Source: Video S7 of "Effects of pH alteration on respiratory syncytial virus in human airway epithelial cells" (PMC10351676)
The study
The authors grow primary human airway epithelial cells from healthy, nonsmoking donors, submerged or at an air–liquid interface, and test how Optate, an inhaled alkaline glycine buffer (120 mM, target pH 9.8), affects infection with GFP-labelled respiratory syncytial virus.

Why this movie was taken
It belongs to a series on ciliary motion, with one movie before Optate and others at 30 min, 1, 2, 3, 4, 6 and 8 h with Optate. This is the 6 h movie. It is a single greyscale-looking transmitted-light view with no evident fluorescent marker; orange patches near the top edge are unexplained. The paper does not describe how the series was filmed; the cells are presumably airway epithelial cells cultured at an air–liquid interface, and no virus is mentioned in the caption. Magnification, frame rate and scale are not given, and no clock or scale bar is visible. The file has 941 frames.

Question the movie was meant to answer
What is the ciliary motion like at 6 h with Optate?

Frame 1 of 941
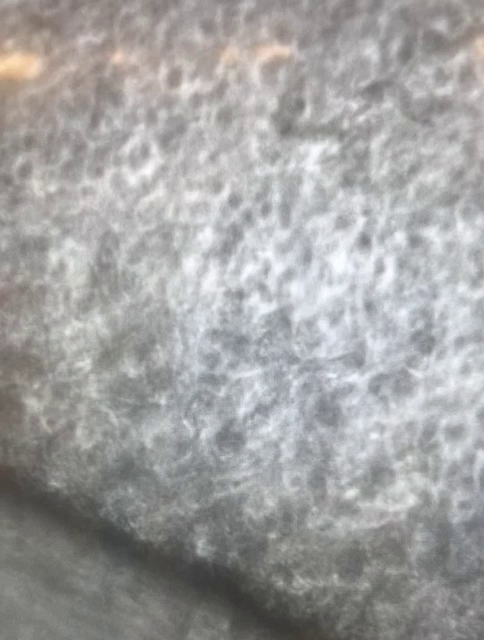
This is presumably a human airway epithelium grown at an air–liquid interface. In such cultures, basal cells anchor the layer and renew it, secretory cells release mucins, and ciliated cells each carry a couple of hundred motile cilia on the apical surface. Axonemal dyneins burn ATP to slide microtubule doublets, bending each cilium roughly ten times a second, and neighbouring cilia coordinate through the thin liquid around them to push mucus along.

The experiment asks whether this motor still runs after 6 h with Optate, an alkaline glycine buffer. Dynein activity depends on intracellular pH; in other airway preparations, acidification slows beating and moderate alkalinization tends to speed it. Cells also buffer and export base, so the pH at the axoneme need not match that of the applied liquid.

At this moment the epithelium still forms a crowded, largely continuous layer, with small rounded profiles packed in a bright mesh and no obvious wholesale detachment. It stops at a dark oblique border, probably a culture edge or a fold. Finer, fibrous texture near that border could be cilia, mucus or uneven cell surfaces; without a label, individual cilia cannot be identified. A still frame cannot show beating, so ciliary activity must be judged from rapid, local flicker in the coming frames.

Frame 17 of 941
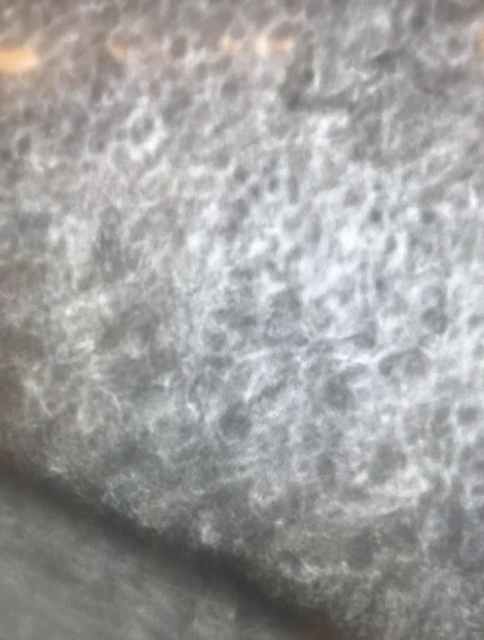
At least some cilia are probably beating at 6 h with Optate. A small patch beyond the central strands, beside a large dark rounded profile, flickers from one distinct frame to the next more strongly than anywhere else in the field, and it stays on the same cells as the picture shifts. A broader, fainter patch off the opposite end of the strands also flickers fast. Dynein-driven bending would change light scatter in just this way, quickly and locally; drift or refocusing would affect neighbours too. This interval is too short to fix a rhythm, and no mucus or debris is carried across the cells.

The epithelium itself stays intact. Its profiles and border shift together and the whole view enlarges evenly by about 3.5%, so no cell moves relative to its neighbours. The camera probably moved closer: the 8 h movie of this series shows the frame of a microscope monitor, so these movies seem to have been filmed off a screen.

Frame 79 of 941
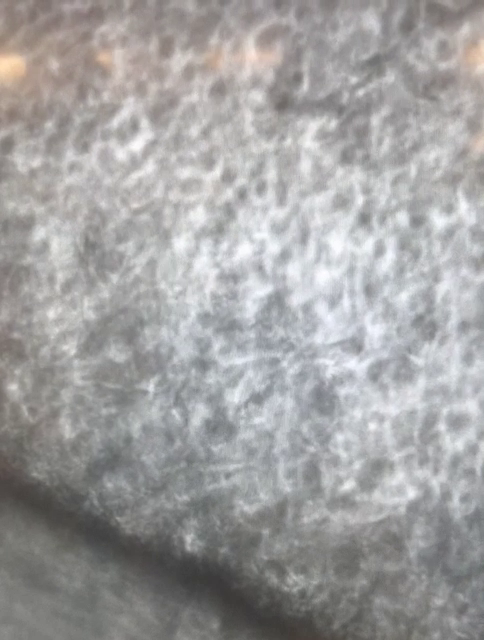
The cilia in the small patch beyond the central strands keep a regular beat. Its brightness now cycles about once every 2.2 distinct frames, while most of the sheet shows no such rhythm. If the camera took 30 distinct frames a second, a guess, that is near 14 Hz, the upper end for airway cilia. With barely two samples per beat, the true rate could be folded to a different value. The broader patch off the other end of the strands flickers fast too, less strongly.

Around these patches the epithelium holds its arrangement while finer material changes texture. Thin straight streaks become clearer near the border by mid-interval and stay, and others fan out beside the central strands. Structures that hold still for many beats cannot be cilia in mid-stroke, so they are more likely mucus strands or surface folds, or come into view with a small focus change. They do not travel relative to the cells, so beating here does not visibly move them.

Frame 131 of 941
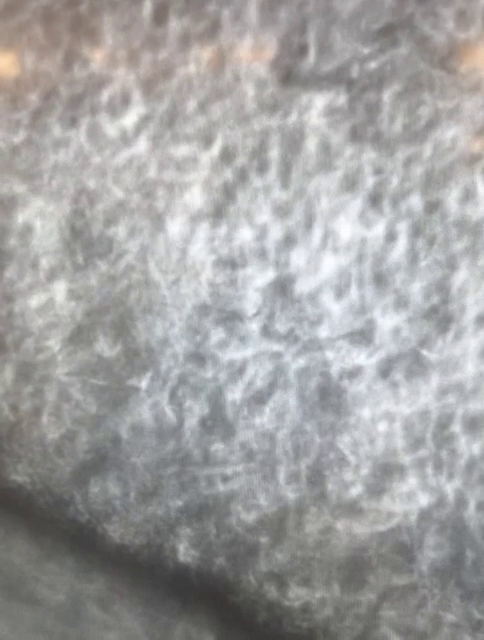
The fast patch beyond the central strands goes on beating, at close to its earlier rhythm of one cycle every 2.2 distinct frames, on the same cells. The second patch, off the other end of the strands, still flickers fast as well. Working dyneins in separate places fit this better than any change of focus, which would not be periodic or confined to a patch.

The rest of the epithelium remains a fixed, continuous sheet. The view enlarges further, from about 5% to 14% above the start and equally in all directions, which means a closer camera and not a stretching layer. Beyond the strands, several dark rounded profiles lengthen into parallel slots without changing neighbours. Columnar cells held by tight and adherens junctions would not plausibly remodel this fast along one axis, so refocusing or directional blur is likelier.

The central strands and border streaks keep their places, which favours folds or tethered mucus. Cilia can beat without visibly moving anchored mucus, so this does not argue against beating.

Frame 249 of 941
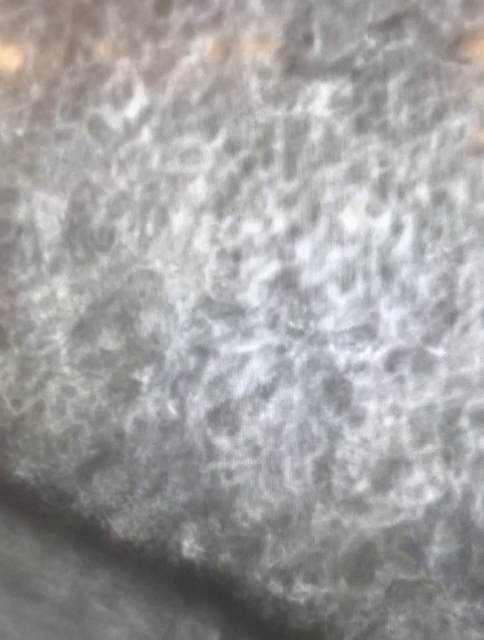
Cilia beat in three separate patches, each with its own rate. The strongest, beyond the central strands, cycles about every 2.3 distinct frames. The broader patch off their other end runs slightly faster, and a third, farther out beyond that one, is much slower, about once every eight frames. Rates that differ between patches but stay steady within each fit independent groups of ciliated cells; screen flicker or camera shake would impose one rhythm everywhere.

In the dark patch beside the strands, a cluster of bright points emerges by about the first third of the interval and stays beside the same cells while its grain varies. It does not share these rhythms, so granules or vesicles coming into focus are more likely than a beating tuft.

The streaks on the border side fade without travelling while small rounded outlines nearby become clearer, which suggests a slow focus change. Neither mucus release nor clearance is shown.

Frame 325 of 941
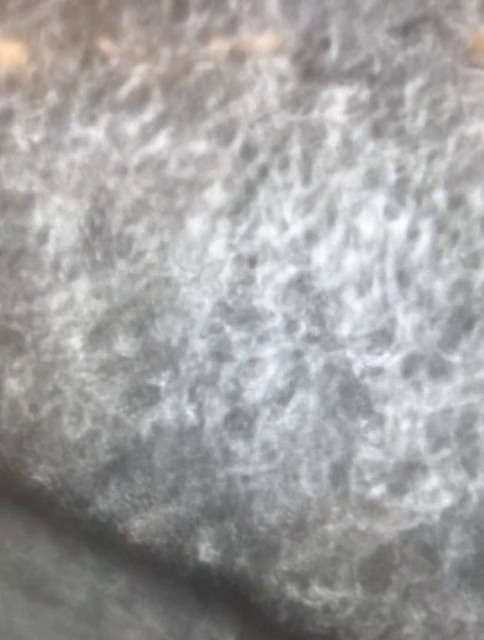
The cilia keep beating while the focus changes around them. The fast patch beyond the central strands still cycles about every 2.2 distinct frames, and the broader patch off their other end also holds a rhythm of its own, close to the first in rate. Their persistence, fixed on the same cells, separates dynein-driven motion from the slow changes elsewhere.

The bright points in the dark patch beside the strands show no such rhythm, and by the end they are hard to separate from small dark rounded outlines around them. Focus is the likelier reason for that loss, because unrelated structures change too. The bright ring of cells breaks into oblique streaks after mid-interval, the central strands fade, and a thin curved band emerges on their far side without its neighbours being pushed apart. That band is probably a surface fold or mucus strand coming into view.

The late shift carries cells and border together, so the beating moves no visible mucus.

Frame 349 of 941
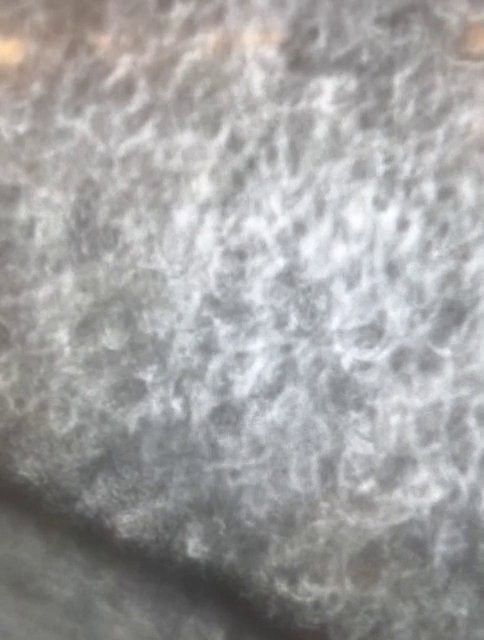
The two fast ciliary patches remain active over this short interval. The one beyond the central strands again flickers most strongly in the field, and the one off their other end is also far above the rest of the sheet. The interval holds too few frames to read a rate afresh, but the same cells flicker as before, so their dyneins are probably still working.

In the dark patch beside the strands, small rounded outlines give way early to a finer mottling whose grain differs from sample to sample. Its frame-to-frame flicker is barely above that of ordinary parts of the sheet, so this looks like granules or folds passing through focus. Coarser structures nearby soften too, which fits.

The paired large rounded profiles beyond the strands keep their shape and spacing, and the curved band nearer the bright cells blurs into straight streaks without pushing them apart. The layer shifts together with its border, so the displacement is not mucus clearance.

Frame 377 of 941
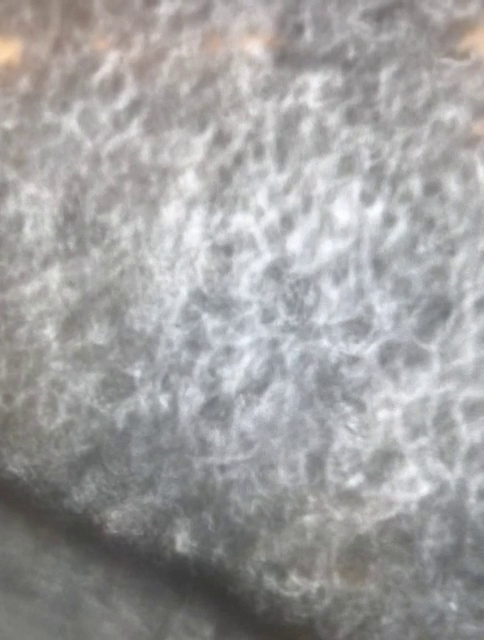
The cilia in the two fast patches go on flickering on their own cells, at either end of the central strands, and stand well clear of the rest of the sheet. This is the beating signal; the busier-looking dark patch between them is not.

In that dark patch the fine mottling persists but keeps rearranging, softening early on and then returning, with no net travel. The paired rounded profiles and other larger outlines change less and keep their spacing. The patch flickers somewhat more than an average part of the sheet, but several times less than the beating patches. Granules or mucus stirred by nearby cilia could do this, as could small focus changes reshuffling fine grain. A weak tuft cannot be ruled out from so few frames.

The straight streaks among the bright cells shift only with the whole layer, so no mucus transport accompanies the beating.

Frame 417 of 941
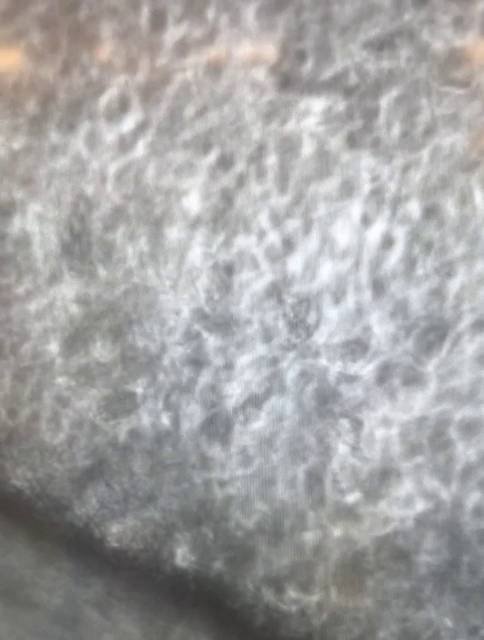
The cilia keep beating in the patches at either end of the central strands, while the dark area between them comes into focus as a separate, non-beating structure. Both patches still flicker fast on fixed cells, far above the rest of the sheet.

Beside the strands, the mottling gathers early on into a compact, rounded area filled with dark grains, which keeps the same neighbours to the end. Rounded outlines elsewhere sharpen too, and the curved band on the far side of the strands fades, so focus has probably moved toward the level of these cells. The grains persist more than they rearrange and show no beat like that of the patches, which favours a secretory cell packed with mucin granules, or vesicles, over a ciliary tuft.

Fine parallel striping also runs across the sheet. It probably comes from filming a screen, and unlike the beating it is not tied to particular cells. No mucus transport appears.

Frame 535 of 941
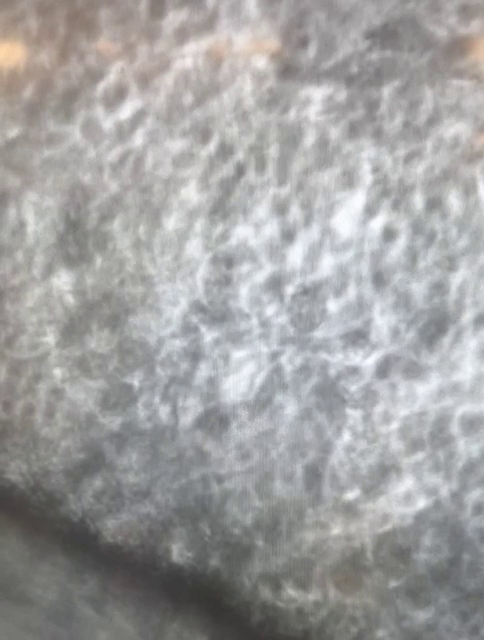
Ciliary beating is now at its clearest. The fast patch beyond the central strands cycles steadily, about once every 2.3 distinct frames, and the cells beside it carry the flicker more strongly than before. The patch off the other end of the strands keeps its slightly faster rhythm, and the slow patch farther out beats about once every eight frames. Each group keeps its own rate, so these are probably ciliated cells whose dyneins still run at 6 h with Optate, without one rhythm shared across the sheet.

The rounded cell beside the central strands does not join in. Its boundary lasts throughout, while the dark grains inside give way by mid-interval to bright points, then fade to a smoother texture. That change is slow and irregular, and neighbouring bright spots merge and streak as well, so granules, vesicles or refocusing explain it better than strokes.

The grains do not travel out of the cell, so neither secretion nor mucus clearance is shown.

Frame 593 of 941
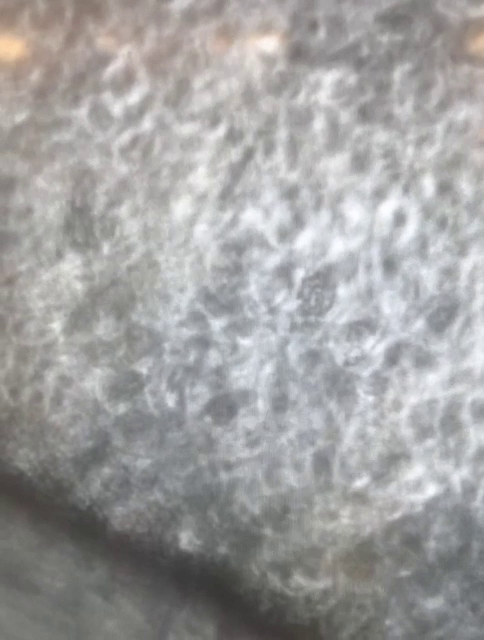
The fast ciliary patch beyond the central strands continues at about one beat every 2.3 distinct frames. The patch off the other end is fainter here, though not shown to stop, since focus is changing: the central strands fade as nearby dark rounded cells sharpen.

The rounded cell beside the strands regains a coarse, changing interior. Its texture stays soft at first; from about two-thirds of the way through, bright grains stand out inside a darker outline and end as a curled group, while the cell keeps its neighbours. They show no beat, so granules or vesicles that come into focus, or are jostled, remain the better reading.

A second small cluster of bright points, next to the paired rounded profiles, is glimpsed early and becomes clearer late. It lies at the edge of the fast patch, so its glints may belong to that beating group, though a cell edge coming into focus could look similar. No material is carried across the surface.

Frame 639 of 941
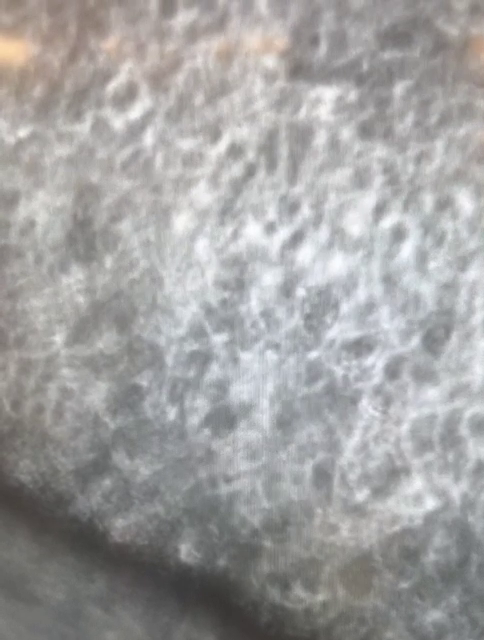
The cilia beyond the central strands beat on strongly, still about once every 2.3 distinct frames, and the cells next to them carry the flicker again. This beat stands out on the same cells even though the bright ring softens and small dark profiles sharpen among the bright cells, which shows that the focus is shifting.

The rounded cell beside the strands keeps a restless interior within a steady outline. Its bright grains form curls in some samples and short rows or separate points in others, then give way to finer, fainter mottling. This slow rearrangement exceeds that in most parts of the sheet, yet it has no beat, so vesicles or granules jostling inside the cell fit better than cilia bending over it.

The second cluster, at the edge of the fast patch, settles into an arc along the rim of a dark oval profile. A cell edge or vacuole coming into focus explains its shape; any flicker there may still come from neighbouring cilia. No mucus transport appears.

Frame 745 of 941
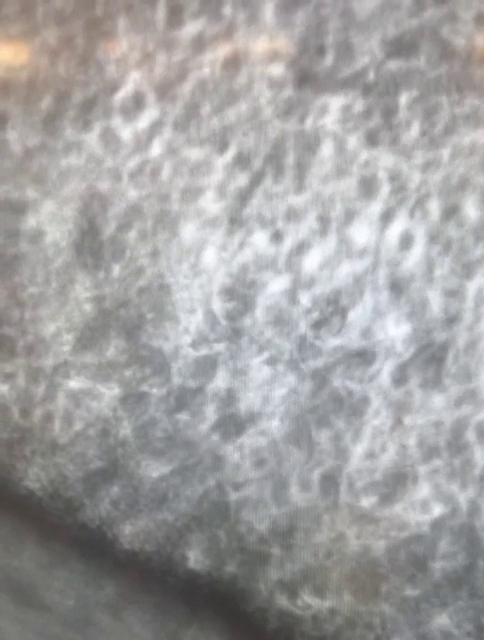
Cilia are beating on both sides of the central strands. The fast patch beyond them keeps its rhythm of about one cycle every 2.3 distinct frames, and the patch off their other end, faint earlier, stands out again at a slightly faster rate. The slow patch farther out also persists, near one cycle in eight frames.

A mottled area on the other side of the pale rounded neighbour becomes clearer late. It lies at the edge of that second beating patch, so ciliated cells are a fair reading there.

The rounded cell beside the strands still lacks a beat. Faint parallel bars early on give way to dark grains through mid-interval, then to a few oblique slots, while its neighbours keep their spacing. Focus is a strong explanation: the curved band on the far side returns from mid-interval, the bright spot at the cell's edge fades, and the paired rounded profiles smear into oblique shadows without the cells being displaced. Nothing is carried across the surface.

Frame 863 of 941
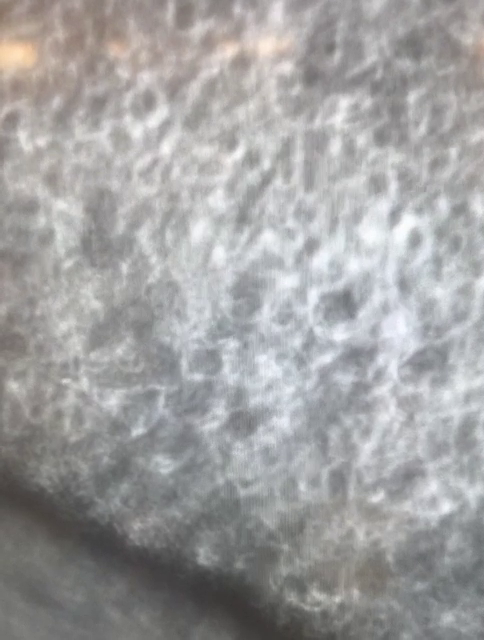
The balance between the ciliary patches changes: the one off the near end of the central strands now flickers most strongly in the field, while the fast patch beyond them weakens but keeps its rhythm. Since straight streaks near the border return mid-interval and break up again, a focus change may have favoured one group over the other; slowing of the weaker group is not shown.

The rounded cell beside the strands now reads as a dark area enclosed by a broad pale rim. The oblique slots inside it break into finer mottling early on, and late in the interval the grains largely give way to a darker, smoother interior while the rim stays distinct. With no beat to lose, this smoothing does not mean arrest. A dip in the sheet or a secretory cell moving through focus would explain it.

The second mottled area dissolves into diffuse shadow, but the beating patch beside it continues, so its fading need not mean the cilia there have stopped. No mucus transport is visible.

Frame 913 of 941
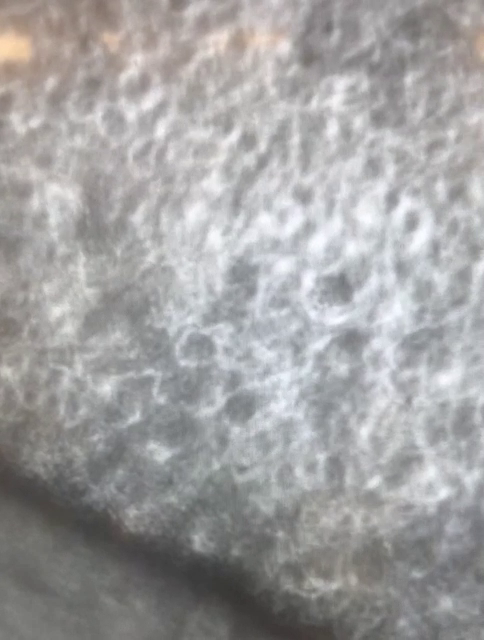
Both fast ciliary patches keep flickering on their own cells. The one off the near end of the central strands is again the strongest in the field, and the one beyond the strands still has a readable rhythm, close to one cycle every 2.3 distinct frames. Cells that continue to beat while focus changes around them argue against a general arrest of dyneins at 6 h with Optate.

The rounded cell beside the strands keeps its dark centre while fine grains return along one inner edge of its pale rim. They are faint early on, become distinct after mid-interval and stay at that margin. Grains that keep to one margin and do not beat fit mucin granules, small vesicles or mucus caught on the slope of a dip.

Focus probably contributes again: a rounded neighbour on the border side gains a crisper bright outline as the grains sharpen, without the cells around it being pushed apart. The layer and its border shift together, and nothing is carried across the surface.

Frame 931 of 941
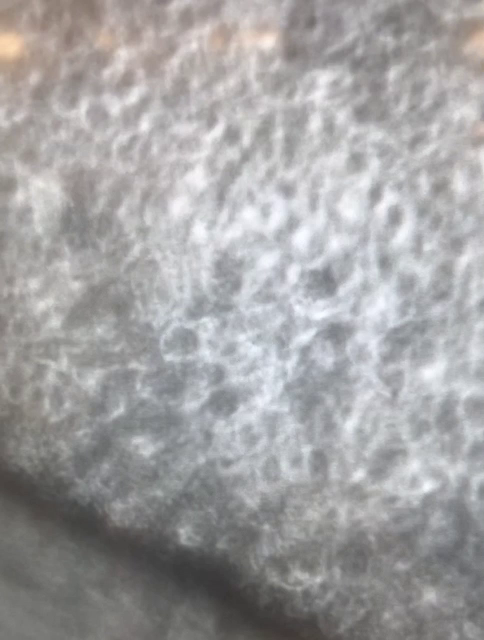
The cilia beyond the central strands again flicker most strongly in the field, while the patch off the near end, still above most of the sheet, is weaker. The interval is too short to read a rate, but the shift in strength between patches without either vanishing fits a moving focus better than one group stopping.

The rounded cell beside the strands stays quiet by comparison. Its grains keep to the same inner edge of the pale rim, blurring slightly mid-interval and returning as a short row of points, while the dark centre remains smooth. Grains confined to one margin fit mucin granules, small vesicles or trapped mucus better than cilia covering an apical surface.

The dark area on the far side of its pale neighbour regains fine mottling late, as the rim softens. It adjoins the second beating patch, so cilia may contribute, but the paired change points to focus. The layer and its border drift together, and nothing moves across the cells.

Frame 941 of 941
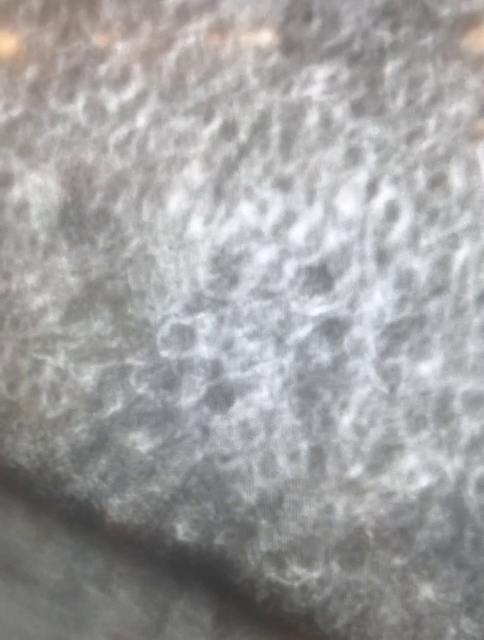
Cilia are probably still beating at the end of the movie. The patch beyond the central strands again flickers from one distinct frame to the next more strongly than anywhere else, on the same cells, though these few frames cannot give a rate. The patch off the other end is fainter.

In the rounded cell beside the strands, the grains along the inner edge of the pale rim soften, become slightly clearer and soften again, which is too brief to read as a beat. A pale strand beside the bright cells looks clearer but keeps its neighbours, which fits a fold or mucus strand entering focus. Fine striping, probably from filming a screen, also returns nearby.

Across the movie the sheet stays cohesive, with no mass shedding, and several groups of cilia keep beating after 6 h with Optate. The movie does not show whether alkaline exposure sped or slowed them, nor that they clear mucus. That would need a known frame rate and the same cells filmed before and after.

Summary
An airway epithelium clears mucus when axonemal dyneins bend apical cilia in coordinated strokes, while junctions hold the sheet together. Here the cells are presumably air–liquid cultures, 6 h into Optate; only frame numbers give timing.

From frame 1 to 941 the sheet stays cohesive and its traceable cells keep their neighbours. The view shifts and enlarges evenly, by about 14% by frame 131, because the camera moved: the 8 h movie shows a microscope monitor being filmed. Against this fixed sheet, three main patches flicker rhythmically on their own cells. One beyond the central strands cycles about every 2.3 distinct frames, one off their other end about every 2.2, and a third farther out about every 8. Two weak patches nearer the border cycle every 4–5. The busier rounded cell beside the strands (249–941) changes slowly and has no beat of its own; granules, vesicles or a dip seen at shifting focus fit better. Streaks come and go without travelling, probably folds or mucus at other depths.

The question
At 6 h with Optate, ciliary beating is very probably present, in patches. Flicker with a narrow rhythm covers about 13% of the area examined; it is absent when the frames are shuffled and stays with the cells as the camera moves. Each patch has its own rate, so there is no single rhythm for the sheet. If 30 distinct frames were taken per second, a guess, the three rates are near 13, 14 and 4 Hz; human bronchial cilia beat near 8 Hz at 37 °C [PMC11354224]. The two fast rates could be folded values of still faster beating. No travelling wave or carried mucus was found. Before Optate, patches cycled every 5–7 frames over about 19% of the field; rhythmic patches also appear at 30 min, 3 h and 8 h, but none was found in the 4 h field. Fields and focus differ, so these comparisons do not show that Optate sped or slowed cilia.

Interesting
1. Neighbouring stripes in the fast patch brighten in antiphase (401–639), as edges swinging to and fro would. Confidence in beating is high, in its true rate low. Filming directly at 100 or more frames a second would settle it.

2. The slow patch appears to quicken, from about one cycle in 8 frames to one in 7. Isolated mouse tracheal cilia beat faster as pH rises from 7 to 8 [PMC11312401], but warming or focus shifting to other cells could do this. Confidence is low. Intracellular pH and beat rate from the same cells, with temperature held, would test it.

3. The rounded cell's interior rearranges without a beat, more than most of the sheet (417–863). Moving granules in a secretory cell are possible; confidence is low. Fixed-focus imaging, then MUC5AC and acetylated tubulin staining, would identify it.

